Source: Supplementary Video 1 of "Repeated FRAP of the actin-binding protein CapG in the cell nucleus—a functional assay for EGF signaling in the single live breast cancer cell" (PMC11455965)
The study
The authors express the actin-binding protein CapG fused to GFP in live human breast cancer cells (MDA-MB-231). They bleach the GFP in the cell nucleus with a laser and follow the fluorescence there afterwards (FRAP). They repeat this in the same cell before and after adding an agent, to compare transport between cytoplasm and nucleus.

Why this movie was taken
It accompanies the experiments with epidermal growth factor (EGF, 200 ng/mL), in which one cell was bleached before EGF and again at set times afterwards (8, 30 and 50 min in the series). Grey level is CapG-GFP fluorescence, on a laser-scanning confocal microscope at 37 °C. There are two stacked panels without labels, which appear to show the same cell in two FRAP runs; top is probably before EGF and bottom after it, but this is not stated, nor is which time after EGF. Frame interval and scale are not given; there is no printed clock or scale bar.

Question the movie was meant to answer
How does CapG-GFP fluorescence in the nucleus change after bleaching, and is it the same or different in the two runs?

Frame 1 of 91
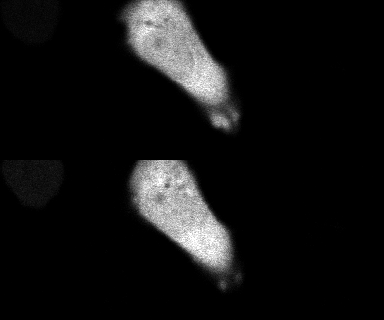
CapG caps the barbed ends of actin filaments in the cytoplasm, but it also resides in the nucleus, so this breast cancer cell holds two CapG pools separated by the nuclear envelope and joined through its pores. In these MDA-MB-231 cells CapG is known to shuttle and to distribute evenly between the two (PMC3979033). The fusion with GFP is about 65 kDa, above the roughly 40-60 kDa where unassisted passage becomes slow, though that limit is gradual (PMC9437005), so its crossing is probably slow or assisted by carriers. Bleaching destroys most of the nuclear GFP for good; later return must come mainly from intact CapG-GFP entering from the cytoplasm, which makes recovery a readout of exchange. Comparing two runs asks whether EGF signalling, known to remodel actin, also alters that exchange.

Both panels look unbleached. CapG-GFP fills cytoplasm and nucleus at such similar levels that the nucleus cannot be outlined with confidence: a slightly dimmer oval, clearer in the top run, probably holds it together with organelle-rich cytoplasm. A darker spot in this region is probably a nucleolus that largely excludes the protein; small dark spots nearby may be vesicles or further nucleoli. No obvious filaments stand out, which suggests that much of the CapG is soluble. The lobes at the cell's narrow end are smaller and dimmer in the bottom run, so the cell edge or focal plane changed between runs. The faint neighbour, expressing little CapG-GFP, offers an unbleached reference within each run, but it is about twice as bright in the bottom one, so brightness is risky to compare between runs.

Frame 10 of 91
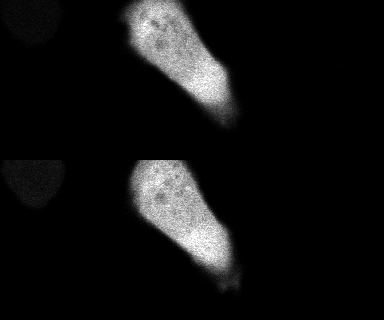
The nucleus has not been bleached yet, so this stretch serves as a baseline: nuclear CapG-GFP stays steady to within about 1% in both runs, level with the cytoplasm beside it and dimmer than the cytoplasm toward the narrow end. An unchanged level fits import and export in balance, but cannot show how fast molecules cross; only bleaching can reveal that.

The cytoplasm is far from still. The small dark spots near the broad end shift and change shape from frame to frame, while the nucleolus-like spot holds its place, so they are more likely moving vesicles excluding CapG-GFP than nucleoli.

At the narrow end of the top run, the bright lobe holds for about four frames and then fades into a faint, diffuse skirt, losing about half its signal. The smaller lobes in the bottom run only blur, and the signal there stays nearly level. The top cell is probably flattening or withdrawing a ruffle or bleb, through actin remodelling, or the lobe is leaving the focal plane. The larger change is in the run thought to precede EGF, so it gives no sign of an EGF effect.

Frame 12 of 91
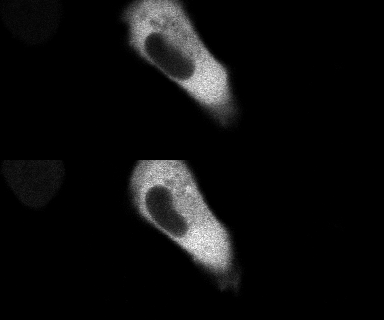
The laser has now destroyed the GFP in the nucleus in both runs, leaving the CapG there in place but mostly invisible; the blank frame 11 probably marks the bleach itself. Nuclear signal falls to about a fifth of its starting level in each run, so the two recoveries begin from nearly the same point. The thin strip of cytoplasm along the nearest cell edge stays bright. Such a sharp border fits a nuclear envelope that keeps the two pools from mixing freely: soluble CapG-GFP would quickly blur an edge drawn within one compartment.

The cytoplasm dims too, by about a tenth toward the narrow end and 15-20% beside the nucleus, probably because the beam also hits CapG above and below the nucleus and spills past its edge; the faint neighbour does not change. About a quarter to a third of the light from the visible cell is lost, so even complete exchange should leave the nucleus dimmer than it began.

The bleached area encloses the nucleolus-like spot but not the shifting dark spots, supporting their reading as a nucleolus and cytoplasmic vesicles. In the bottom run it is slightly smaller and indented on the vesicle-rich side, so the nucleus may have changed shape or tilt, unless the bleach outline differed. Recovery cannot be judged yet.

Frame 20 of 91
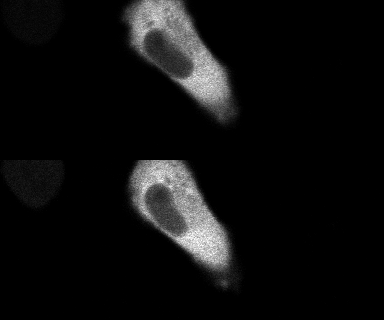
CapG-GFP is now returning to the nucleus in both runs, about twice as fast in the bottom one. The first step after the bleach is a different process: within one frame the cytoplasm beside the nucleus brightens by 6-11% and the nucleus brightens in both runs, probably as intact CapG-GFP spreads quickly through the cytoplasm around and above the nucleus, with some GFP perhaps leaving a reversible dark state, known from other FRAP work (PMC4169462). From then on the nucleus climbs gradually, which reports the envelope crossing. The bottom cytoplasm is only about a tenth brighter than the top one, too little supply to explain a twofold gap; faster passage through the pores could. If the bottom run follows EGF and both have the same timing, this suggests EGF speeds exchange, but a change in nuclear shape or focal plane could contribute.

The returning protein brightens most of the nucleus together, without a front spreading from the rim, and the border stays sharp. CapG-GFP therefore seems to diffuse quickly once inside, leaving the envelope as the slow step. In the bottom run, a darker patch reappears near the nucleus's broader end, as expected if a nucleolus excludes the incoming CapG. The nuclear indentation there also becomes shallower, so it was at least partly a changeable nuclear shape.

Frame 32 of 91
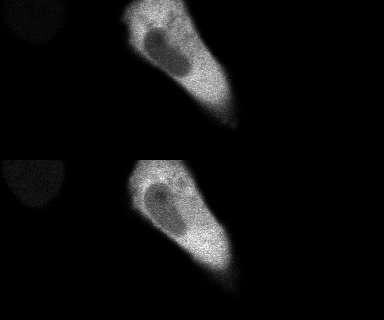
CapG-GFP keeps entering the nucleus in both runs, and the bottom run stays ahead. Its nucleus reaches a little under 60% of the brightness of the vesicle-rich cytoplasm beside it, against under 45% in the top run, which has only now reached the brightness the bottom nucleus had at the previous note. Recovery is gradual, with no sudden jump. This fits slow, continuous passage through many pores rather than a leak in the envelope. The cytoplasm dims slightly while the light from the whole visible cell stays level in the top run and drops only about 2% in the bottom one, and the neighbour holds steady. The cytoplasm is therefore mostly giving up fluorescent CapG and taking back bleached molecules, with little loss to imaging.

In both runs a dark patch now stands out at the nucleus's broader end because the nucleoplasm around it has filled; its return in the top run too strengthens the nucleolus reading. The top nucleus gains a shallow dent on its vesicle-rich side, while the bottom one keeps the remains of its own. Denting is therefore not peculiar to the bottom run and probably does not explain its faster recovery.

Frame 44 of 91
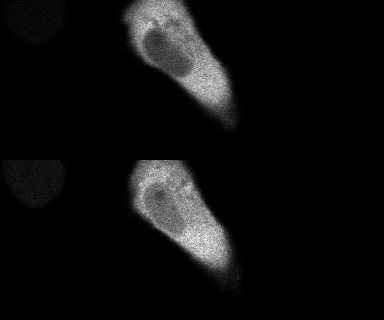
CapG-GFP continues to cross into the nucleus, and the gap between the runs widens. In the bottom run the nucleus rises to nearly three quarters of the brightness of the vesicle-rich cytoplasm beside it and their border is becoming hard to trace; the top nucleus passes half and keeps its strong contrast. The neighbour stays steady within each run, so drifting illumination does not explain either gain. Because the neighbour is about twice as bright in the bottom run, through a change in its own focus or shape or in the display, the nucleus-to-cytoplasm contrast is the safer comparison; that too favours faster exchange there. Full recovery need not restore the starting brightness, since the bleach removed part of the cell's fluorescent CapG.

The nucleolus-like patch in the bottom run stays dark as the nucleoplasm fills, consistent with continued exclusion of CapG. The bottom nucleus also loses its dent by about frame 36-40.

The top cell reshapes: its edge beside the broad end of the nucleus bulges outward, thickening the cytoplasmic strip there, and the nuclear dent becomes shallower. This is probably local cortical or membrane remodelling, and it brings no jump in nuclear signal.

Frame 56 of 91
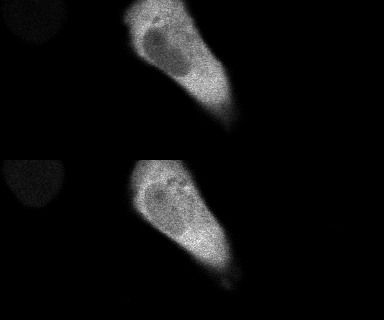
CapG-GFP keeps accumulating in the nucleus in both runs, and the bottom run is nearing exchange balance first. Its nucleus is now about 85% as bright as the vesicle-rich cytoplasm beside it. The top nucleus also climbs, by about an eighth over this stretch, yet reaches only about 60% and still contrasts strongly. The bottom cytoplasm beyond the nucleus dims by about a tenth as the nucleus fills; mixing of fluorescent and bleached CapG between the pools fits part of this, and a shift in cell thickness or focus at the narrow end may add to it, because the cell as a whole loses only about 2%. As the pools converge, net gain should slow even if pore passage stays equally fast, so the remaining climb need not mean weaker transport.

The nucleolus-like patch stays dark in the bottom run, still apparently excluding CapG.

In the top run, the dent on the vesicle-rich side returns, so this deformation of the nucleus is reversible, while the bulge of the cell edge beside the broad end smooths but only partly relaxes. A small bright spot at the top cell's narrow tip comes and goes, and another, fainter, appears in the bottom run late on, probably brief ruffling or blebbing in both conditions.

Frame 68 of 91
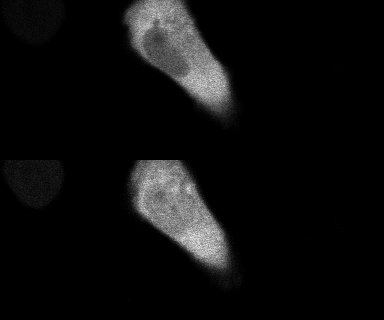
CapG-GFP in the bottom run now seems close to its exchange balance: the nucleus is at about 92% of the vesicle-rich cytoplasm beside it and has nearly merged with it, while the narrow-end cytoplasm stays brighter, as it was before bleaching. Most of its nuclear CapG must therefore be exchangeable rather than permanently held. The top nucleus reaches about two thirds and keeps a clear border, so its recovery is slow and still unfinished; the gap has almost stopped widening because the bottom run has little left to gain. This interval cannot show whether the top nucleus would reach the same level.

The nucleolus-like patch persists in the bottom run. A smaller, fainter dark spot farther along holds a fixed place within the same nucleus, so it is possibly a second nucleolus.

Beside that nucleus, the dark vesicles fade from view, probably by moving out of focus, while a bright spot near the far cell edge, present since before the bleach, persists, perhaps CapG at a small actin-rich fold. In the top run, a dark vesicle comes to abut the nucleus's broad end, resembling a nuclear projection, and the bulge of the nearby cell edge relaxes further. The faint tip lobes are again transient in both runs.

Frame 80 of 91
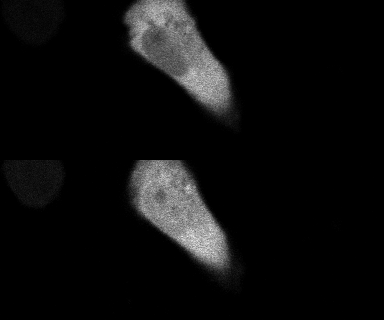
CapG-GFP exchange in the bottom run has almost run its course: the nucleus matches the vesicle-rich cytoplasm beside it to within a few per cent, and the brighter strip along the nearest cell edge has nearly blended in. Narrow-end cytoplasm remains brighter, but it did so before bleaching, so this is not missing recovery. Balance does not mean transport has stopped; molecules probably still cross both ways with little net gain. The top nucleus keeps gaining CapG-GFP, now about as much relative to its cytoplasm as the bottom one, and reaches about three quarters of the vesicle-rich cytoplasm beside it. It keeps a distinct border, still well short of balance.

With the nucleoplasm filled, the nucleolus-like patch in the bottom run stands out sharply, and the smaller spot farther along stays in its place, which strengthens the case for a second nucleolus or other CapG-poor nuclear body.

In the top run, dark vesicles gather and shift near the nucleus's broad end. The apparent nuclear projection narrows, rounds up and tapers back onto the nucleus from frame to frame, so an abutting vesicle and a true projection cannot yet be told apart. The nearby cell edge becomes notched, probably by cortical actin remodelling, without any jump in nuclear CapG.

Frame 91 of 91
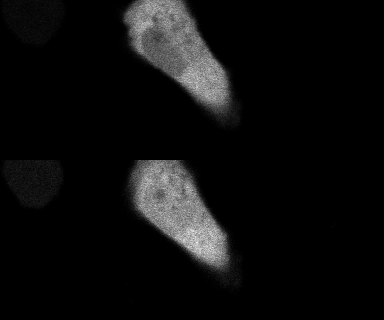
CapG-GFP exchange in the bottom run has reached near balance: the nucleus gains only a few per cent more, and its level relative to both the vesicle-rich and the narrow-end cytoplasm is back to what it was before the bleach, so almost all of its nuclear CapG is mobile. The top nucleus is still filling, rising by almost a tenth here and closing a little of the gap, but it ends at about four fifths of its neighbouring cytoplasm with a visible border. The bottom nucleus passed that relative level near frame 50, so exchange there is about twice as fast. If that run follows EGF, EGF could speed pore passage; recovery reflects two-way exchange, so import alone cannot be singled out. One cell and unstated frame timing also limit the claim, and repeated bleaching is not excluded as a cause.

In the bottom run the nucleolus-like patch and the smaller spot both keep their places, so the smaller one is probably a second nucleolus or nuclear body rather than a passing vesicle. The bright spot near the far edge weakens a little at the end while dark vesicles beside it become clearer. In the top run the dark spot at the nucleus's broad end separates as a round body, so it was probably an abutting vesicle, and the notched cell edge smooths out.

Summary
CapG, an actin-capping protein, occupies cytoplasm and nucleus in this breast cancer cell, and the nuclear envelope limits exchange between the two pools. Before bleaching (frames 1–10), nuclear CapG-GFP is steady, level with the vesicle-rich cytoplasm beside it and dimmer than the narrow-end cytoplasm in both runs. By frame 12 the laser has cut nuclear GFP to about a fifth in both, leaving a sharp nuclear border; the cytoplasm near the nucleus also dims but partly refills within one frame. Intact CapG-GFP then enters the nucleus over tens of frames. It brightens the nucleoplasm broadly, without a visible front from the rim, so passage through the envelope, probably at the pores, is slower than spreading on either side. Relative to the vesicle-rich cytoplasm, the bottom nucleus is at about 0.4 by frame 20, 0.7 by 44, 0.9 by 68 and 1.0 by 91, its starting balance. The top nucleus reaches about 0.35, 0.5, 0.67 and 0.8 at the same frames and is still rising. Meanwhile the nucleus dents and fills out, vesicles shift, and the cell edge remodels, without sudden jumps in nuclear signal. Times are in frames because the interval is not given.

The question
Nuclear CapG-GFP falls sharply at bleaching and returns gradually in both runs, but about twice as fast in the bottom run. Frame 12 shows similarly dark nuclei; the difference widens until about frame 68, then narrows as the bottom nucleus runs out of room to gain and the top one keeps filling. The bottom nucleus regains its full pre-bleach balance with the cytoplasm, and the top about 70% of the way. Absolute brightness does not return because the bleach removed about a quarter of the visible cell's fluorescence. Loss to imaging is small: the neighbour does not fade, and the visible cell loses only about 2% (top) and 8% (bottom) after frame 13. The bottom cytoplasm is only about a tenth brighter and its nuclear section slightly smaller, too little to explain a twofold difference. The movie clearly answers that recovery differs, provided both panels share the same timing. It only partly supports an EGF effect: the panels are unlabelled, one cell is shown, and repeated bleaching, focus or nuclear shape could contribute. A mock-treated cell bleached twice would be the key control.

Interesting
First, recovery speeds differ about twofold, yet the nucleus-to-cytoplasm balance before bleaching is nearly the same in both runs. Import and export may therefore rise together, as with more permeable pores, rather than import alone. I am moderately confident. Testing: bleach the cytoplasm to measure export, block carriers or exportin-1, and compare inert GFP-tagged proteins of similar size.

Second, the nucleus changes shape within a run: the bottom dent at frame 12 has filled out by about 36–40, while the top dent comes and goes. Cytoskeletal forces or crowding vesicles may push on the envelope. The change is clear in this optical section, but its cause is a guess. Testing: image lamin and actin in three dimensions, with and without myosin inhibition.

Third, a dark patch at the nucleus's broad end keeps about 70–75% of the nucleoplasm's brightness as the nucleus fills, suggesting that a nucleolus largely excludes CapG; light from above and below may hide how fully. A smaller spot in the bottom nucleus stays equally fixed in place and may be a second one. I am fairly confident of the first, less so of the second. Testing: co-label fibrillarin, and compare GFP alone to separate size exclusion from CapG-specific behaviour.

